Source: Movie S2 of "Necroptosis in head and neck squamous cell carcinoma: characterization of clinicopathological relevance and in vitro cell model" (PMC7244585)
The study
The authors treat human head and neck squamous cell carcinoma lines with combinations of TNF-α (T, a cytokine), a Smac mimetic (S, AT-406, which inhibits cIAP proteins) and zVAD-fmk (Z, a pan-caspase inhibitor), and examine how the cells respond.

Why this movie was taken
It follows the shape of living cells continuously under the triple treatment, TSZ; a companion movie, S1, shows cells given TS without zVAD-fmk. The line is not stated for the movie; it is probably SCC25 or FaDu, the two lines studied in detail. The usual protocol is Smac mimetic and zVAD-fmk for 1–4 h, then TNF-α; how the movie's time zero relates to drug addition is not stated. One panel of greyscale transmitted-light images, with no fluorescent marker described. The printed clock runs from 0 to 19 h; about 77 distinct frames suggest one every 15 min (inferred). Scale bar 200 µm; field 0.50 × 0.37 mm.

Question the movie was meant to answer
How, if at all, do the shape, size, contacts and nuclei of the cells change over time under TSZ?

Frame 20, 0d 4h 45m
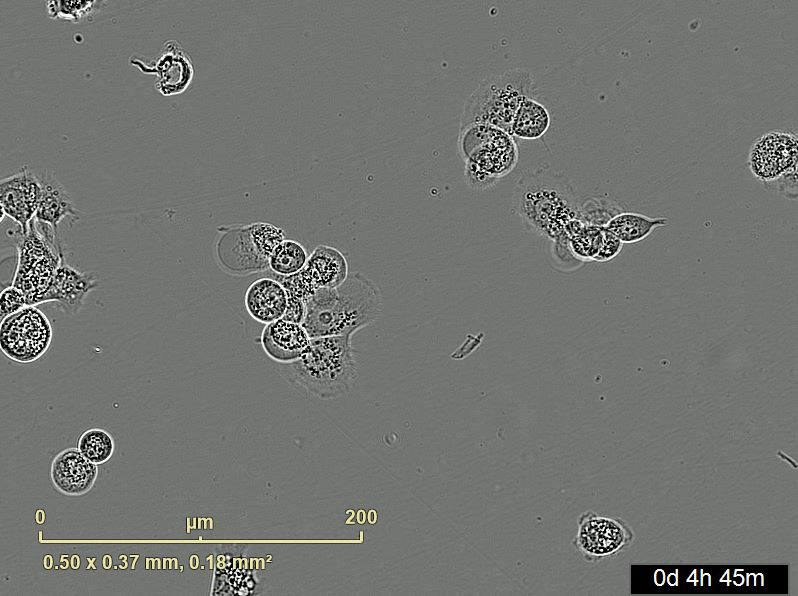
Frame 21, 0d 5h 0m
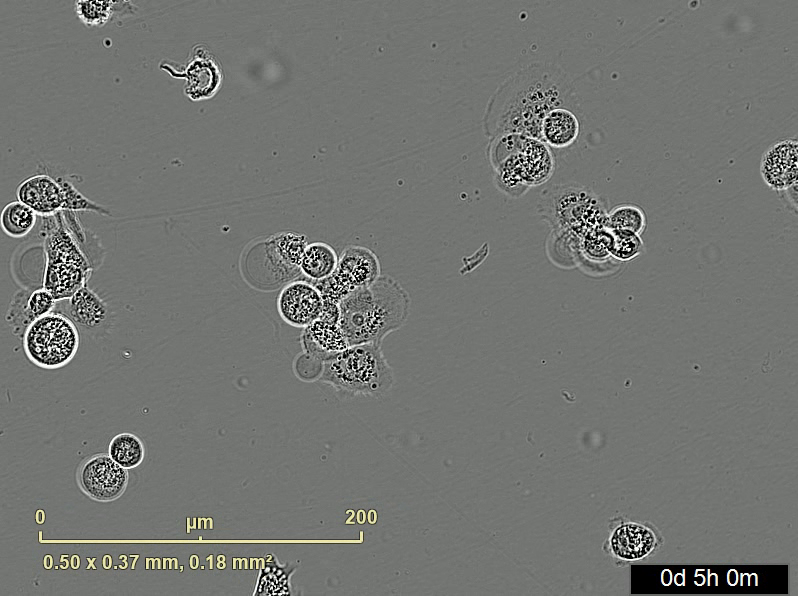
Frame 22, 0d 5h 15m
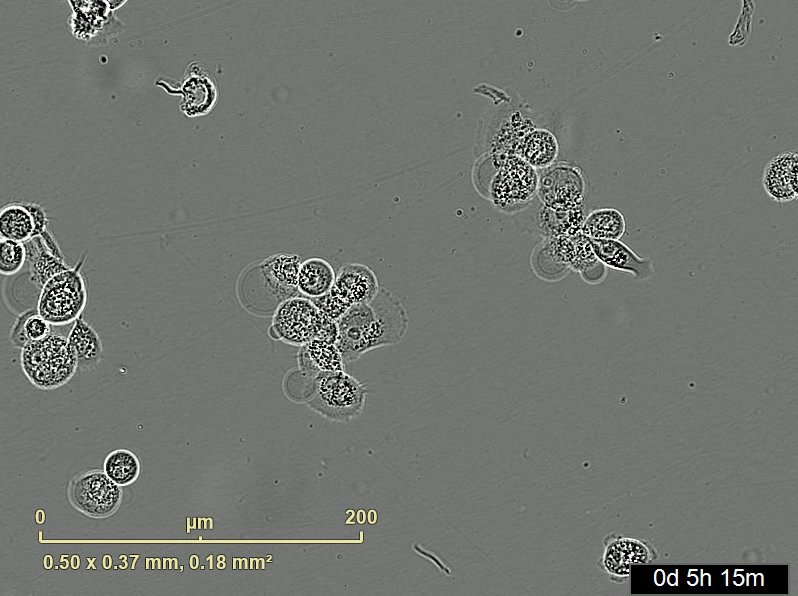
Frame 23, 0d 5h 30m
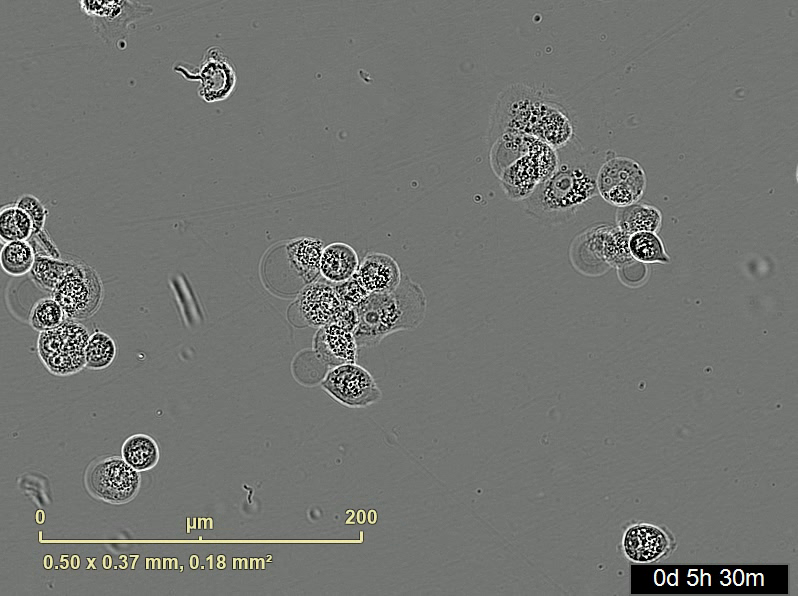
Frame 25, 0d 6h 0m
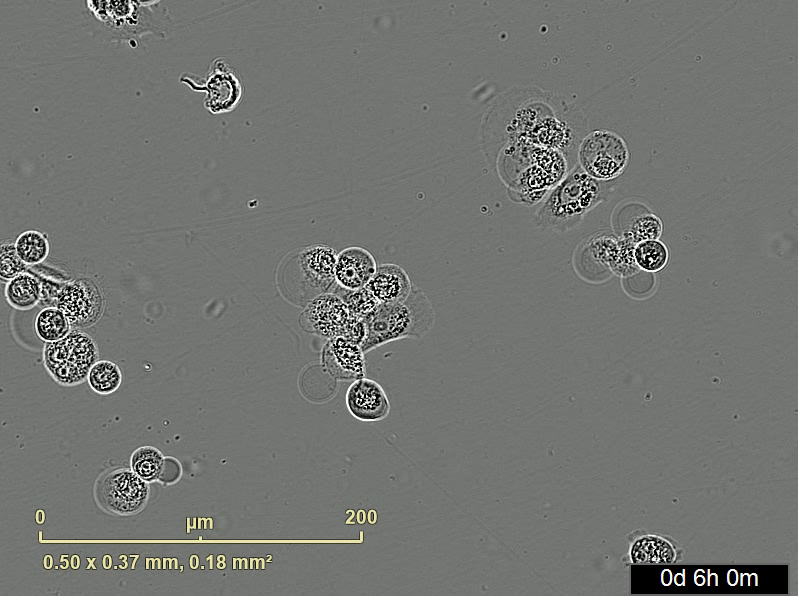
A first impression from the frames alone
Balloons point to the free side, while granular cores stay packed at cell-cell contacts. Seen: in the paired cells, the lower cell's pale shell and the upper cell's clear balloon lie on opposite outer sides, with both granular cores near the shared contact. In the upper-right group, its small cluster and the central island, cores are grouped inward and most clear balloons project into open medium. Inference: junctions or junctional cortex may pin membrane and organelles, so membrane lifts where the cortex is free. This would make the balloon site depend on prior contacts rather than chance. Purely geometric exclusion by neighbours is the main alternative. The detached ghost is also one-sided, so contact cannot be the only cause of polarity. The notes describe one-sidedness but not its orientation.

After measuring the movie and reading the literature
Dying cells' balloons mostly face open space
In one movie of cancer cells dying by necroptosis, 17 of 22 large clear balloons pointed away from the average direction of the neighbouring cells, but this is no more outward than expected if neighbours are simply in the way.

The test that mattered came out against the proposed mechanism: balloons are not more outward than simple exclusion by neighbours predicts. The tests of cause, with junction markers or junction removal, cannot be run on this movie.

What is seen: SCC25 cells treated with TNF, Smac mimetic and zVAD round up and raise a large clear balloon, usually from one side, while granular contents remain as a core. In the lower-left pair the lower cell lifts a rim from frame 21-22 and the upper cell pushes out a bleb at frame 25. From frame 27 on both cores lie within 18-43° of the contact axis. But the balloons begin 133° and 118° from the contact, on the outer flank rather than opposite, so the tidy back-to-back look partly develops later.

Across the field I marked 22 onsets by eye, not blind. Seventeen point more than 90° from the mean contact direction; five do not, including two probable balloons over neighbours at frame 43. The mean is 120°, against 90° for random directions (p=0.004). The tendency is therefore real in this movie.

If each neighbour blocks 30° either side, the expected mean is 116°; with 45° it is 129°; with 60° it is 139°, and the balloons are then significantly less outward than predicted. The free-gap measure agrees. One statistic went the other way: nearest-neighbour angle at 30° exclusion (p=0.019), which weakened to 0.105 with sure parents and vanished at 45°. The four single-contact cells lean outward without significance (p=0.12). The test had 89% power for a preference with 40° spread, but 10% at 60° spread, so a weak bias survives. Balloons over granular cells are harder to see, which inflates the outward count.

A detached cell with no visible contact at frames 31-35 is as one-sided as the others, and on touching the island its core does not sit at the contact. Its earlier history is unseen. Another cell kept its core on its former contact side after detaching, a single case for contact memory.

The TS companion cannot test orientation. The source paper mentions only disconnection, swelling and intact nuclei; Figs 2, 3, 4 and Supplementary Fig. 2 show no balloon orientation. The nearest paper opened places MLKL damage at junctions, with protrusions not necessarily at the same sites. What remains new is a small angle count that geometry can explain. Junctional pinning is unsupported, not excluded.

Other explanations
1) Junctional cortex pins membrane and core. For: pair cores beside the contact (2 of 2 cells); one cell keeping its core on the old contact side. Against: onsets at 118-133° rather than opposite; no excess over 30-45° exclusion apart from the p=0.019 nearest-neighbour result; exceptions 5/22. About 12% as a real additional effect; a weak one is not excluded.
2) Visibility bias. Clear shells show against empty medium and hide over granular cells; several are partly hidden at frames 16-21 and 43-47. About 60% that it contributes (not exclusive of the others); it inflates the outward count. Not tested.
3) Prior spread-cell polarity or free lamella edge. Most peripheral cells had a free outward edge; the pair was already round. About 20%; not separable here.
4) Passive rolling of rounded cells. Pair angles from frame 27 on argue against it there. About 10%; not tested in the groups.
5) MLKL damage at junctions sets the balloon site. Balloons mostly appear away from contacts. About 5%; MLKL was not imaged.

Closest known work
Nearest, PMC7305196 (opened): HT29 necroptosis; pMLKL hotspots and Annexin V sites lie preferentially at junctions or former contacts; protrusions 'did not necessarily appear at the same location' as hotspots; death by single-site blowout. Same: location of necroptotic membrane events relative to contacts. Differs: no balloon angle measured. Left as new: only the angle count (17/22 outward, not beyond 30-45° neighbour exclusion).
PMC7588466 (opened): E-cadherin confines the bleb-forming area in migrating zebrafish germ cells; living cells, not necroptosis.
PMC12779560 (opened, only the abstract passage returned): ballooning in necroptosis when SIGLEC12 is lost; nothing on orientation in what I read.
PMC5532237 (abstract only): geometry predicts bleb sites in Dictyostelium. PMC6294780 (abstract only): pyroptosis morphology. Nine searches of titles and abstracts found no paper on necroptotic balloon orientation; this is a limited search.

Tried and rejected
Unrestricted-direction null (p=0.001-0.004) rejected as the wrong test because neighbours occupy space; replaced by 30/45/60° exclusion. Mean contact direction is ill-defined between opposite neighbours, so nearest-neighbour angle and free-gap midpoint were added; same conclusion except nearest-neighbour at 30° (p=0.019 all, 0.105 sure parents). Dropping the two frame-43 inward events raises the bias (30° p=0.058; 45° p=0.39; 60° p=0.90), still not significant. Core shrinkage in the pair: withdrawn, because only the fraction of a growing shell was measured. Drift and repeated frames checked: frame 78 essentially duplicates 77. S1 checked for balloons. Not done: blind or second annotator, coordinate-jitter test, automatic segmentation. Events share neighbours and p values are uncorrected, so they are indicative only.

